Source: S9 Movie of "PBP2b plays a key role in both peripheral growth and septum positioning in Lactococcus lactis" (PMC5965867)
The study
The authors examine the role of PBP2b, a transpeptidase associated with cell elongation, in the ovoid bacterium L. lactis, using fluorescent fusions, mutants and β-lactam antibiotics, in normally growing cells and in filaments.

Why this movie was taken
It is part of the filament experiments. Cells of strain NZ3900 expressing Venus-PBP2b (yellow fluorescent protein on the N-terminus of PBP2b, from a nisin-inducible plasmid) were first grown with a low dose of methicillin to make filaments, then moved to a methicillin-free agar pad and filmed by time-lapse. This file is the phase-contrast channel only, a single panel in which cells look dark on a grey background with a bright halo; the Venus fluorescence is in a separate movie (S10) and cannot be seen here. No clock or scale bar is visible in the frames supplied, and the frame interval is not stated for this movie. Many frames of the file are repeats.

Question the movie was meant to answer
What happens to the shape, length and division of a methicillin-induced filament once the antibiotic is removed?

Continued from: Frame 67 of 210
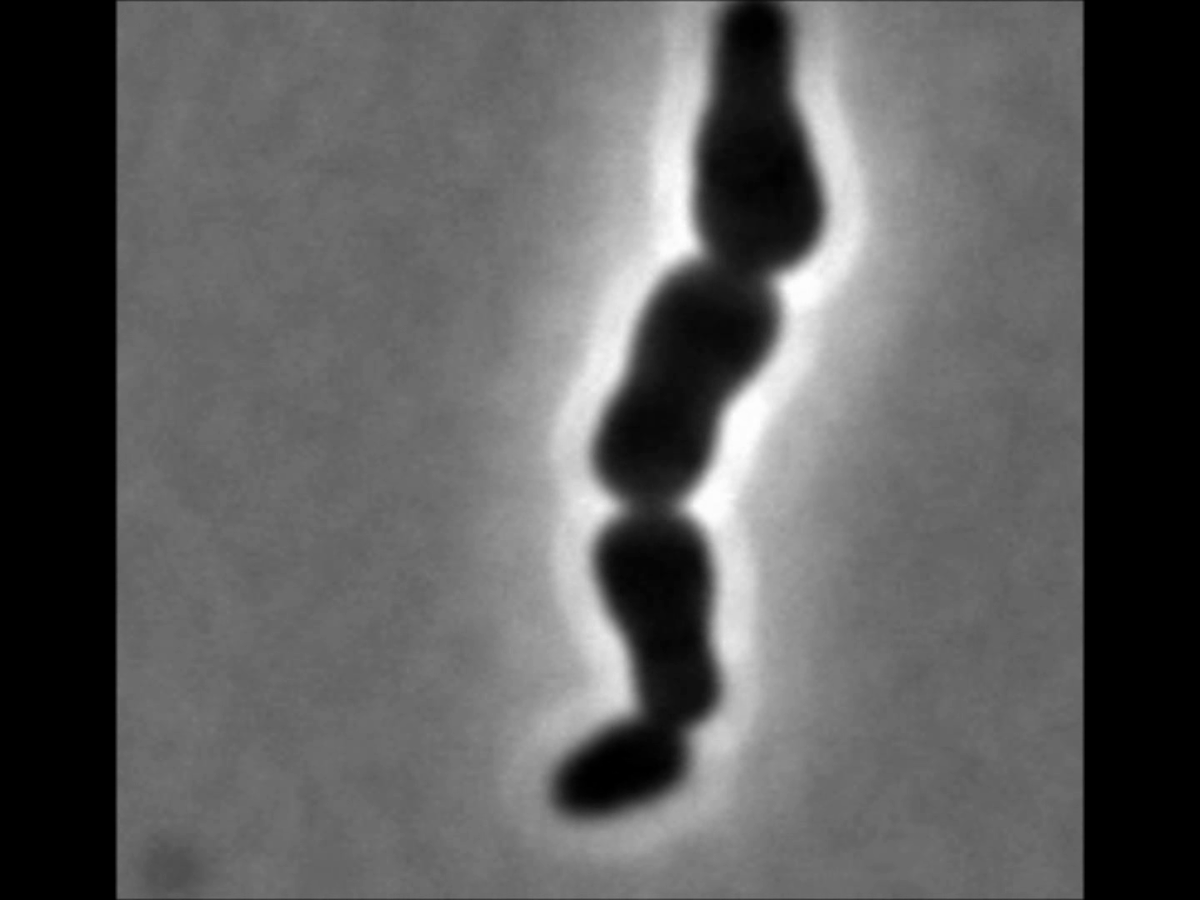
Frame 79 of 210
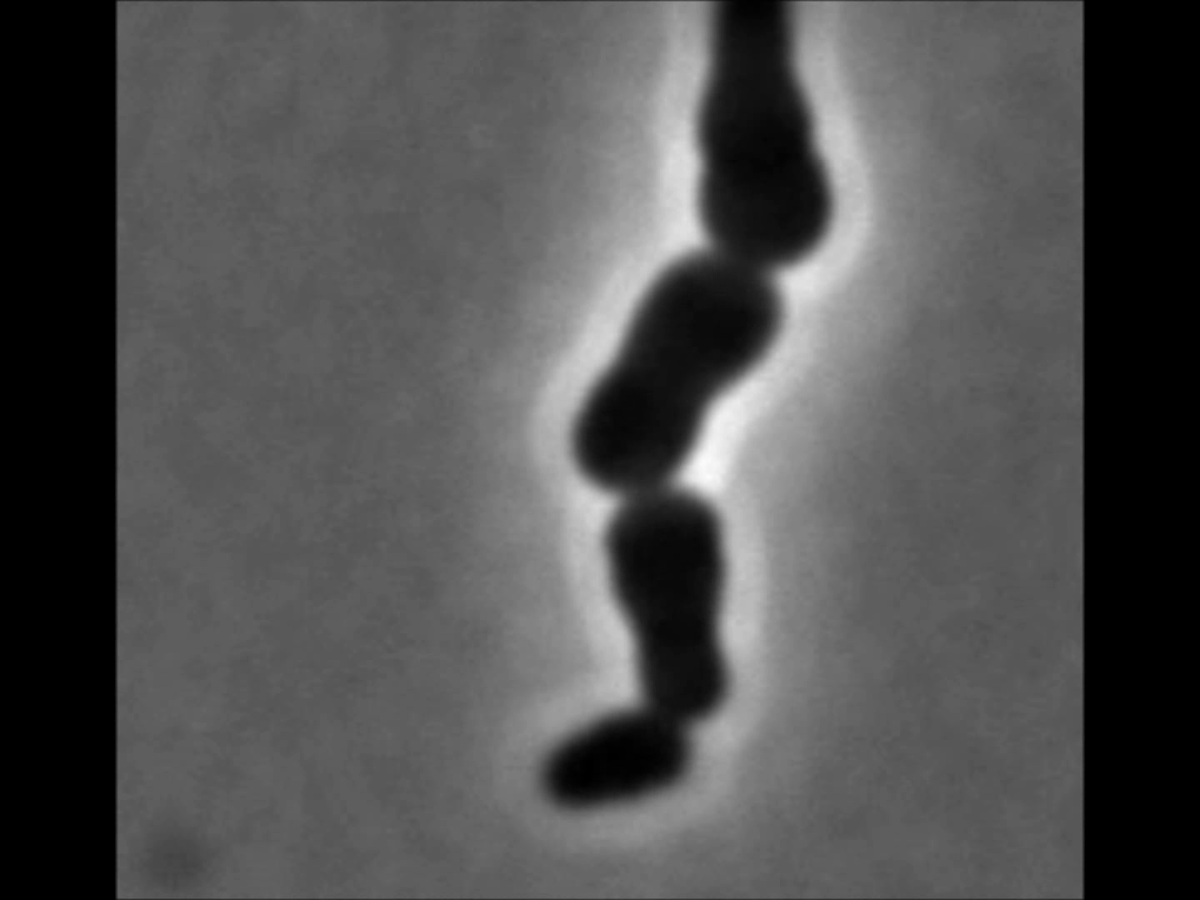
The junction between the middle and lower units is now opening like a hinge, so its septum is probably complete and hydrolases are splitting it unevenly. The rounded poles have moved sideways past each other: they still touch on one side, while a wedge opens on the other. This is the hinging that the earlier note predicted for a finished cross-wall, although phase contrast cannot show the septum and growth pushing against the agar may supply much of the force. No unit has detached.

Elongation continues, with both units beside this hinge roughly 4–5% longer. The swollen segment has gained a shallow pair of notches between its widest part and its shoulder. In the paired fluorescence movie (S10) a PBP2b band crosses the segment here, so this is probably an active division site, though a change in focus could sharpen its outline. Its maximum width is unchanged, so this oversized wall seems to be partitioned rather than slimmed. The midlength waist of the middle unit still lags, which shows that neighbouring sites mature independently. The chain changed in one step, so no rate can be read.

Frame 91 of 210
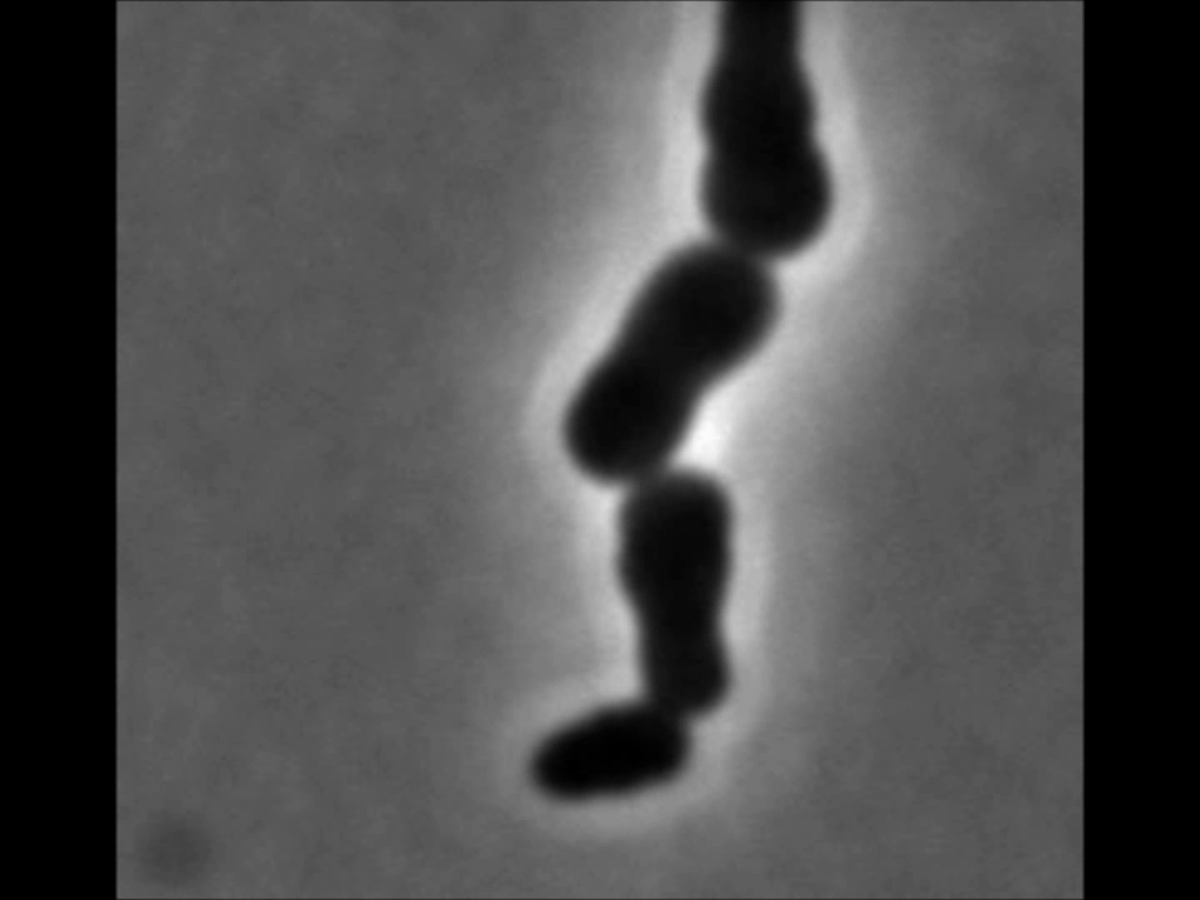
The chain is still elongating while its finished junctions work loose, so growth is now helping to rearrange the new cells. The ovoid tip is about 5% longer and the lower unit about 3%, while the middle unit has hardly lengthened. The tip's growth further corrects the early idea that slim-end wall was inert: it still carries active peptidoglycan synthesis.

At the hinge below the middle unit, the lower unit's rounded pole has slid farther alongside its neighbour, and the two still touch on one side. This supports a completed septum with uneven hydrolysis, probably pushed along by elongation, although neither process is directly visible. The swollen segment rounds more clearly into its neck, and its paired notches now set off two distinct lobes, making a focus artefact less likely and an active division site more likely. Its maximum width persists. The middle unit's waist may be slightly sharper, but convincing septation there is still lacking. No unit has detached.

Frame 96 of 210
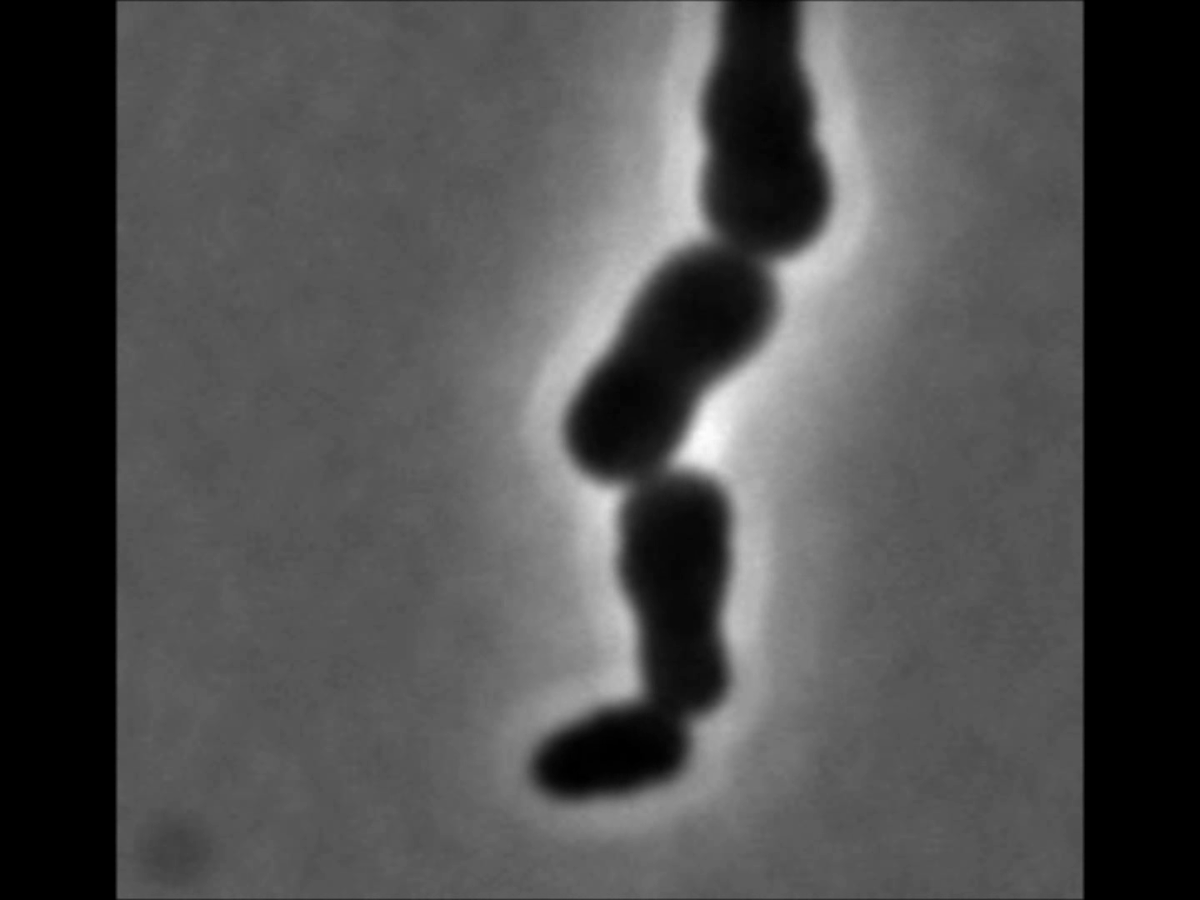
The chain shows no visible growth, constriction or separation over this interval. Its necks, hinge angles and waists all match the previous frame. This is probably one stored exposure repeated, so it does not indicate that wall synthesis or splitting has paused.

The arrangement reached so far does show what each new cell has inherited. The middle unit has two lobes around a central waist, the upper about a tenth broader than the lower. It has the outline of an ovoid cell preparing to divide at its middle, but in the paired fluorescence movie (S10) PBP2b sits in the two lobes rather than at the waist, so its next wall zones may lie there instead. The lower unit is lopsided, with a wide upper part narrowing to a slim lower end well below its middle. That narrowing could be a young division site, but it could equally be the old step between wall widened under methicillin and the original slim end. If it is a division site, it should pinch inward on both sides in a later exposure, whereas an inherited step should simply persist as the cell lengthens.

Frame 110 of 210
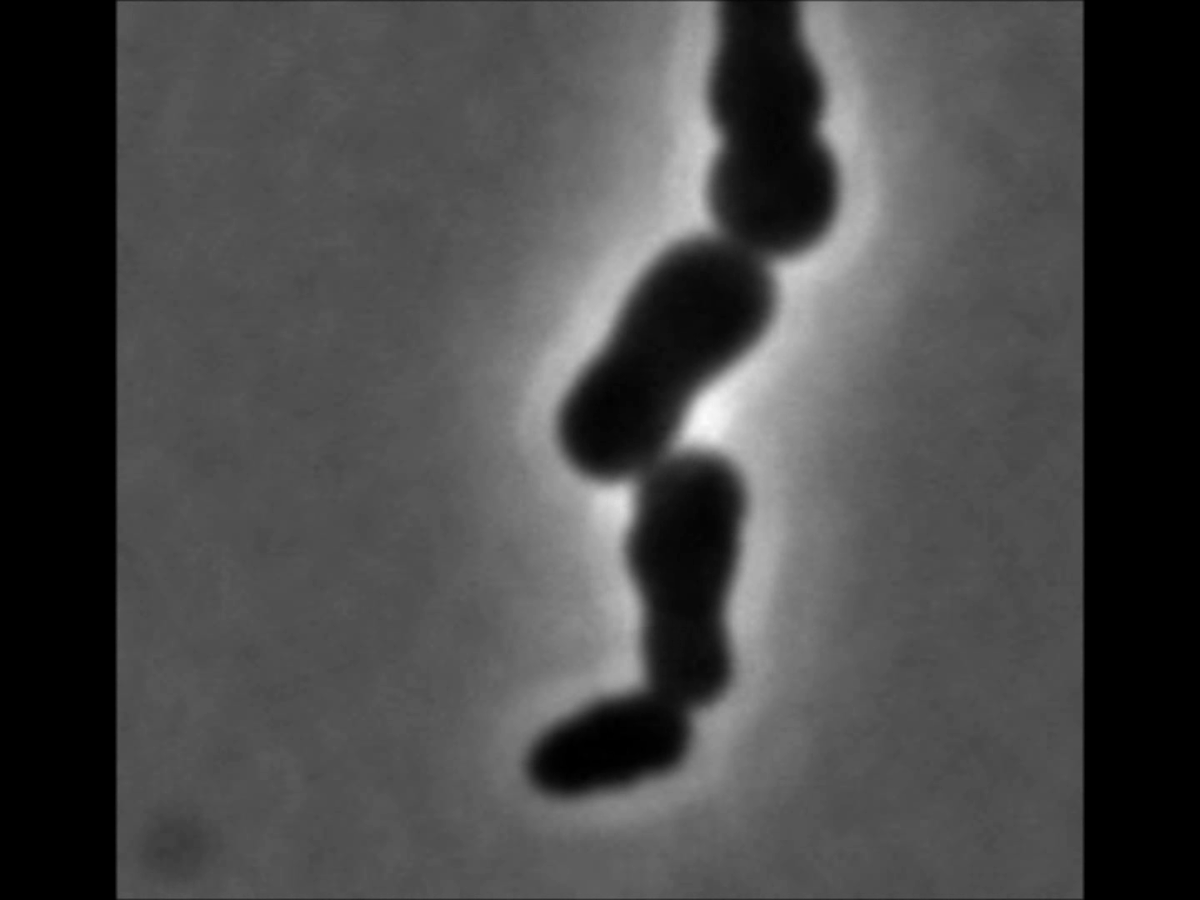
The swollen segment is now clearly dividing. Its paired notches have cut inward on both sides, narrowing the waist by roughly a tenth, and the lobe beyond them is rounding towards a near-spherical cell. This settles the earlier worry about focus in favour of a real constriction, probably FtsZ-guided septal synthesis closing across wall widened under methicillin. The lobe keeps its full width, so excess girth is being shared out between shorter daughters rather than removed.

Below, the lower unit has slid further alongside the middle unit, its rounded pole still touching on one side. The lower unit itself has hardly lengthened, but the middle unit is about 3% longer and the ovoid tip nearly a tenth longer, so growth elsewhere in the chain probably helps push the poles past each other while incompletely split wall holds them together. The lower unit's narrowing is slightly better defined on both sides, weakly favouring a young division site over an inherited step. The middle unit's waist still lags. The chain changed in one step, and no cell has detached.

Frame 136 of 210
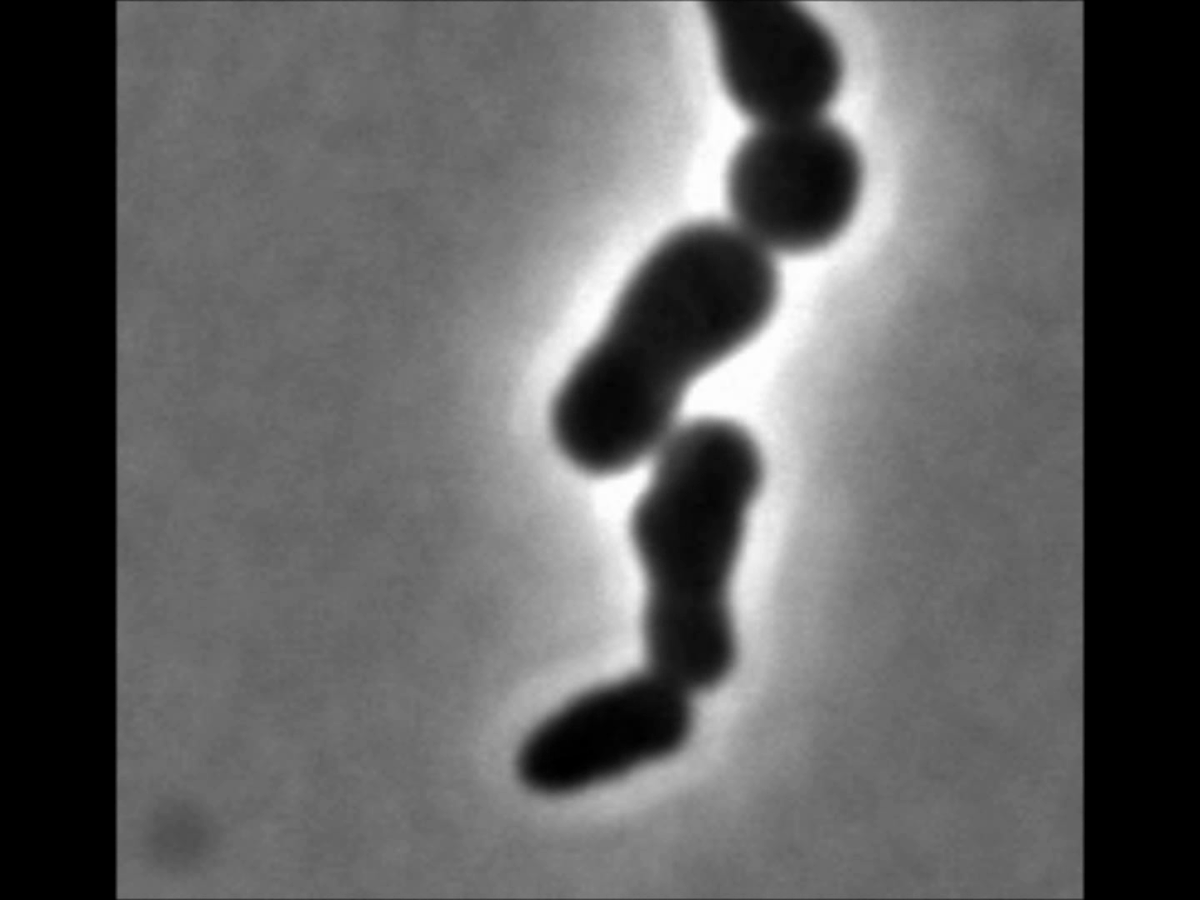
The swollen segment has nearly resolved into two units, so septal synthesis can clearly close even wall widened under methicillin. Its waist narrowed by roughly a third over two steps, with the larger share in the first. The brighter halo of the last exposure may sharpen its edges but cannot explain this earlier change. The lobe below is now almost a sphere at undiminished width, consistent with growth at the septum giving way to pole formation. The unit above, also rounding at the neck, has tilted over. That kink suggests hydrolases are splitting a nearly finished cross-wall, though growth pushing a thin neck sideways could also bend it.

The lower unit's narrowing now pinches in on both sides, further favouring a young division site over an inherited step. Its upper pole has slid further alongside the middle unit, and the ovoid tip is nearly a tenth longer, so elongation continues during division. The middle unit's waist still lags, and no cell has clearly detached.

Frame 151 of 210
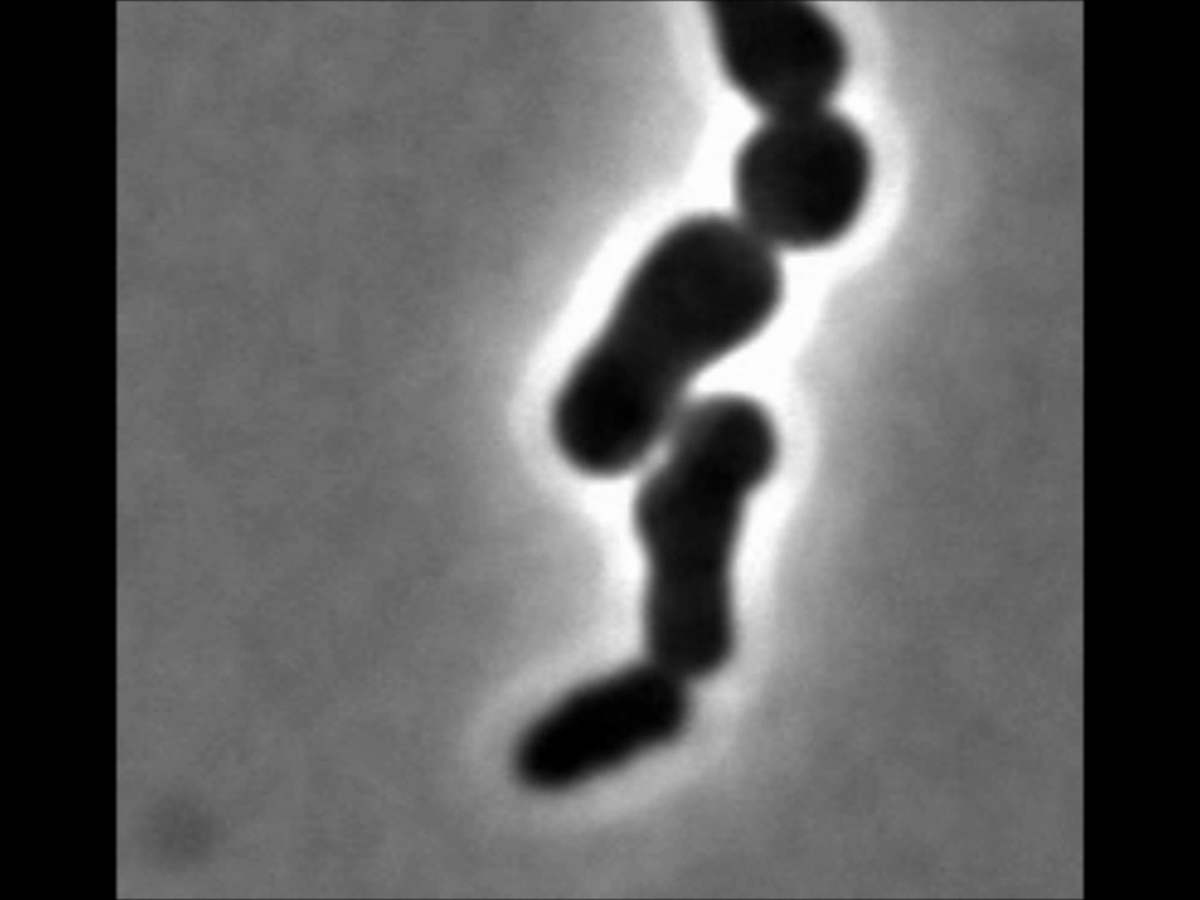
The lower unit is elongating and probably subdividing at a new place, near its upper pole. It is about 5% longer, and its upper lobe has rounded, shifted sideways and become separated from the shoulder below by clearer notches on both sides. FtsZ-guided wall synthesis could be constricting there, but bending as the growing pole pushes past the middle unit could also contribute. A paler seam now separates these two cells along more of their contact, consistent with continued splitting of shared wall, though full detachment is not proven.

Lower down the same unit, the pinch has become less distinct rather than deeper, so my earlier case for a young division site there is weakened; an inherited width step remains possible.

In the swollen segment, the neck is slightly narrower, while the near-spherical daughter has lengthened by several per cent without slimming. Peripheral synthesis may therefore be active in it, continuing growth as septation finishes. The middle unit's waist still lags.

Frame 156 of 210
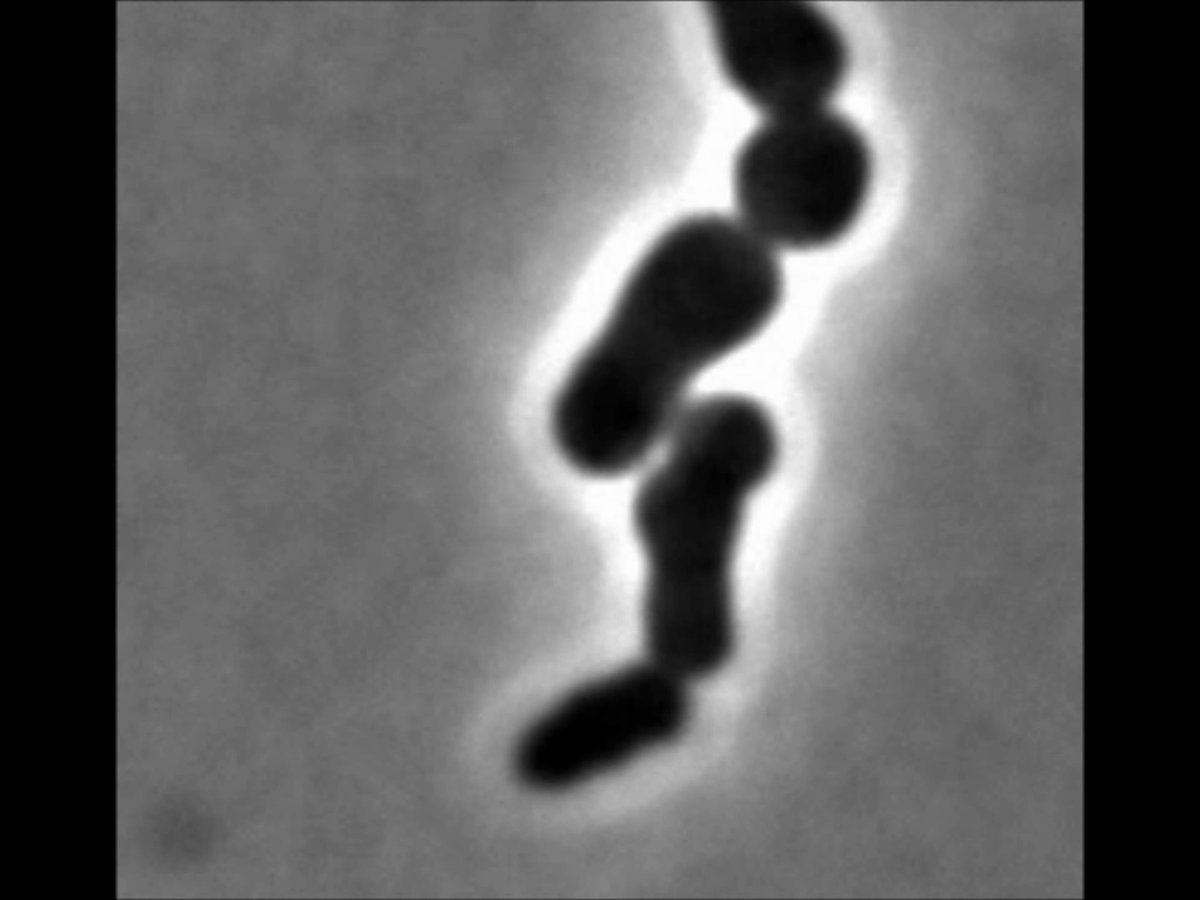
The chain shows no visible growth, constriction or separation over this interval. Its necks, hinge angles and the seam between the middle and lower units are unchanged. This is probably one stored exposure repeated, so it does not mean that wall synthesis or splitting has paused.

The arrangement does show how far each site has come. The near-spherical daughter meets its neighbours only at narrow contacts, as expected where septation is complete or nearly so. The lower unit's upper lobe is less advanced: its two notches are offset, and the body between them is hardly narrower than the lobe, so bending explains this shape about as well as early septation. A division site there should next narrow across both notches, whereas a bend should simply shift as the unit grows. The middle unit's upper lobe remains the broader of its two, now by about a quarter, so if it divided at its waist its daughters would probably inherit unequal girth.

